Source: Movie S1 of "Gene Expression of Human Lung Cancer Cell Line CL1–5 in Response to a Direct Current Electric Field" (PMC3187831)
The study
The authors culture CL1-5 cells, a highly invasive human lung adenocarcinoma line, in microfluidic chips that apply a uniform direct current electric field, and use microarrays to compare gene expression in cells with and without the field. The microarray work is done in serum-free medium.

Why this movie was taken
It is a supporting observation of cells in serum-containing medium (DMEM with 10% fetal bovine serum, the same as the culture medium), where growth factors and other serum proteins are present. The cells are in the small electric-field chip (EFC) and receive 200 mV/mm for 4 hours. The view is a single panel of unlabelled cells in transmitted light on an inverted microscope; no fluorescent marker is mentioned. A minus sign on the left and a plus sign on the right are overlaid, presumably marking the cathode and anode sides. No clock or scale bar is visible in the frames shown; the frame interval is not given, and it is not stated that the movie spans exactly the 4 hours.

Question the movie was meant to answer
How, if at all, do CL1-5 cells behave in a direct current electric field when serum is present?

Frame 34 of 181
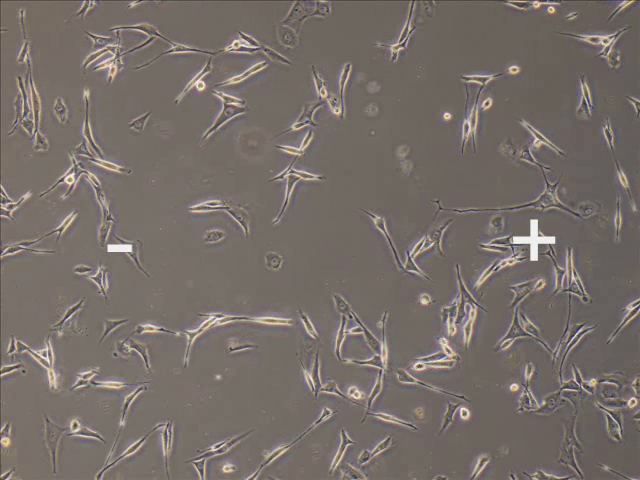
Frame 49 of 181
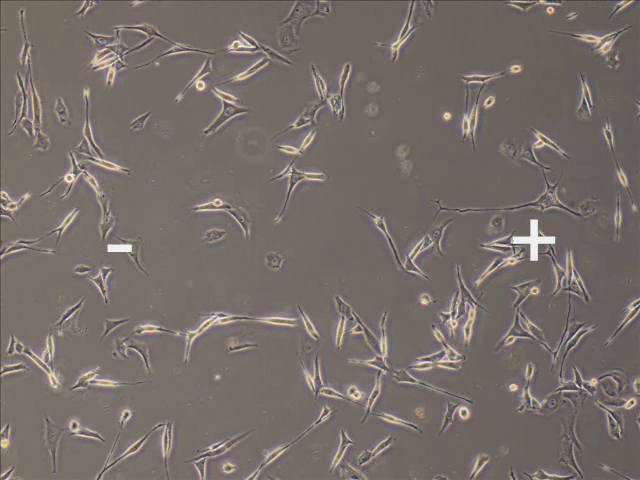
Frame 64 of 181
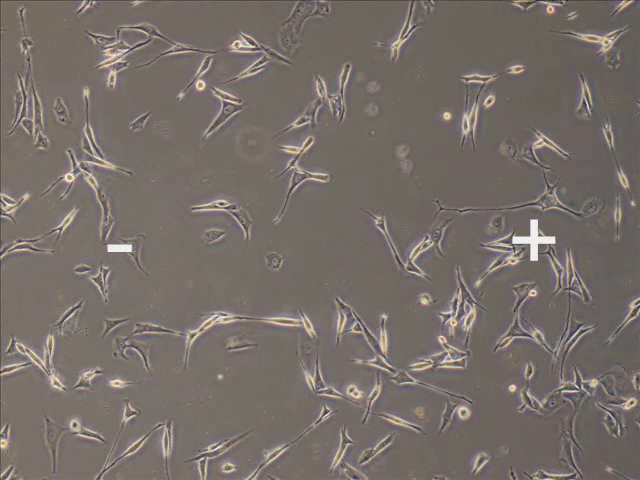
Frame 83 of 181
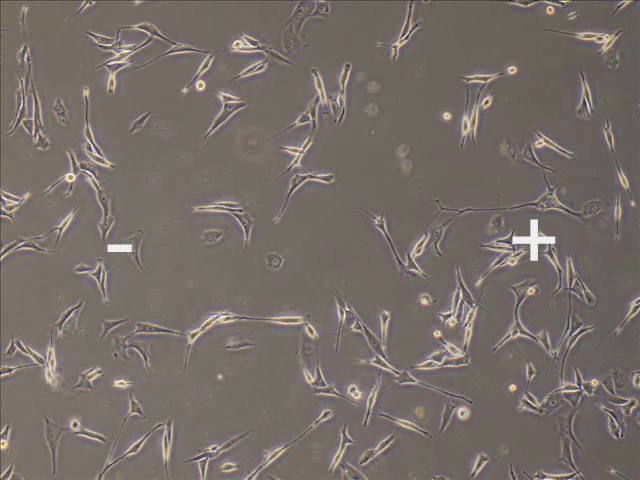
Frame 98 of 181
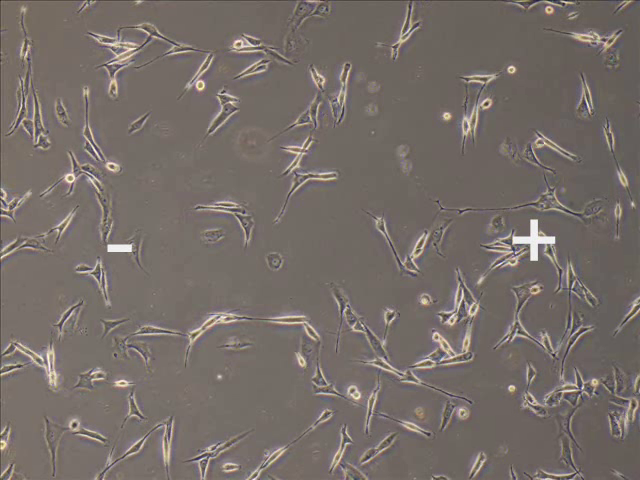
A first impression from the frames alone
A cell body appears to travel anodeward along a process whose tip is already anchored, stretching its rear until it snaps. Seen: at about frames 34-57 a triangular body sits at the cathode end of a long thin process. The anode-side tip of that process hardly moves for the rest of the movie. The thick, bright body lies progressively nearer the tip (about frames 98, 124, 150 and 173), while a thin strand lengthens behind it and is gone at 181, leaving a short spindle. Inference: this looks like two-stroke migration, with the process fixed first and the nucleus and body pulled along it later, rather than a continuously advancing lamella. If so, the field could bias which process the body enters, and tip tracking would miss much of the anodal travel. Caution: a second bright spindle overlaps around frames 98-124, so one cell sliding along another's process is possible.

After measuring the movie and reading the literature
Two tandem cells mistaken for one travelling body
What looked like one lung-cancer cell body sliding along its own fixed arm and snapping its tail is really two touching cells moving together, and the snapping tail most likely belongs to the second one.

What could not be tested comes first. Cell identity through an overlap needs a nuclear or membrane label; a role for the field needs a field-off movie; a general claim needs more pairs. None exists here: this is one pair in one movie.

The first reader saw one lung cancer cell whose body slid anodeward along a process with a fixed tip, stretching its rear until it snapped. On the distinct pictures (about 49 in 181 frames, drift below 1 px) half of this holds. The tip of the long process moves only about 2 px from f48 to f181, while a thick body closes on it, its front taper going from about 55 to about 95 px. The process is already there in the earliest clear pictures (f18), so the first stroke was never seen.

The other half does not hold. A second cell (B) comes from the cathode side, touches the first (A) by about f63-f71 and lies along it. Two dark cores are separate in 5 of 5 pictures from f142 to f157 and again at f181, so the end state is two spindles. The thin strand was not behind A earlier; it appears where B had been, carries a bead, and is broken at f180 and gone at f181. It is most likely B's tail.

Evidence against a clean story: from f161 to f180 the detector finds only one core, and the septum is not traceable without a break. By eye B's front stays behind, but an exchange of order keeps about a one-in-five chance. If it happened, A's body moved about 25 px rather than 45.

Elsewhere in the field, 0 of 4 hand-picked anode-facing fronts had a fixed tip. Only one (c1) allowed the body to be measured apart: from f41 to f181 its tip moved 40 px and its body 50, so the body gained about 10 px. I therefore withdraw my earlier statement that tip and body moved together in all four; one of them, c6, is itself a pair.

The source paper uses the movie only to show anodal migration in serum; its Methods, captions and all five figures add nothing on this behaviour. The nearest paper, PMC3739739, measured anodal migration of the same cells in serum. Two-step body movement is known in neurons (PMC7490296) and leader-follower contact in glioma (PMC10937189). What is new is one example in this line. Cause, mechanism and any field effect are untested. Interest is low.

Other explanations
(1) One cell, two-stroke, strand its own rear (about 0.02): against it, two separate cells before contact and two cores at f142-f157 and f181. (2) B overtakes A and takes over the process (about 0.2): permitted by the overlap and by the broken septum series; against it, B's lower front looks continuous and stays behind the front body by eye. (3) Artefact of drift, compression or repeated frames (below 0.02): shift under 1 px, motion through about 14 distinct pictures. (4) Field biases which process is entered: untested. (5) Tip tracking misses much anodal travel: 0 of 4 other fronts had a fixed tip, but in the one cell with separable body (c1, f41-f181) the body gained about 10 px on the tip (tip 78.5 to 118.5, body centroid 54.2 to 104.3), so a small lag-and-catch-up is not excluded. (6) Follower triggers the leader: n=1, with A moving slowly from about f101 and mainly after f131, more than 30 frames after first contact.

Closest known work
Nearest: PMC3739739 (opened in passages): CL1-5, 10% FBS, 300 mV/mm, 2 h; anodal, directedness -0.68, 13.99 um/h, cells outlined and tracked every 20 min. Same cells, serum and direction; differs in field strength, and passages found by a search for contact, nucleus, process and movie did not report body versus process or tandem pairs. 
PMC7490296 (opened in passages): neurons extend a leading process, then move the cell body. Same kind of step; other cell type, no field.
PMC9982589 (opened in passages): stick-slip migration of elongated cells on suspended fibres; other substrate, no field.
PMC10937189 (opened in passages): glioma leaders and followers with cadherin contacts; similar tandem contact, no field.
PMC10625109 (opened in passages): dynein-linked body displacement along protrusions; mechanism only.
PMC3367809 (not opened, abstract only): model of follow-the-leader chains.
Left as new: only that one CL1-5 pair in serum and a field did this.

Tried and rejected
My first version said that tip and body advanced together in c1, c2, c3 and c6. On measuring this held up only for the tips: c2's centroid includes neighbours, c3 mainly lengthens with its rear held, and c6 is itself a tandem pair with a septum near 48. c3's thresholded tip fell from 73 (f135) to 62 (f153) as the faint tip dropped out, so its value is by eye. Width threshold merged A and B; halo-separation shoulder slipped to B at f138-f161 and one bead pick (f172) landed on the body; bent-path kymograph was crossed by a neighbour; patch correlation failed where cells moved; strips c4, c5, c7-c10 were not used as evidence. Axial core tracking lost one body at f161-f180. Four literature searches gave mostly off-topic papers.

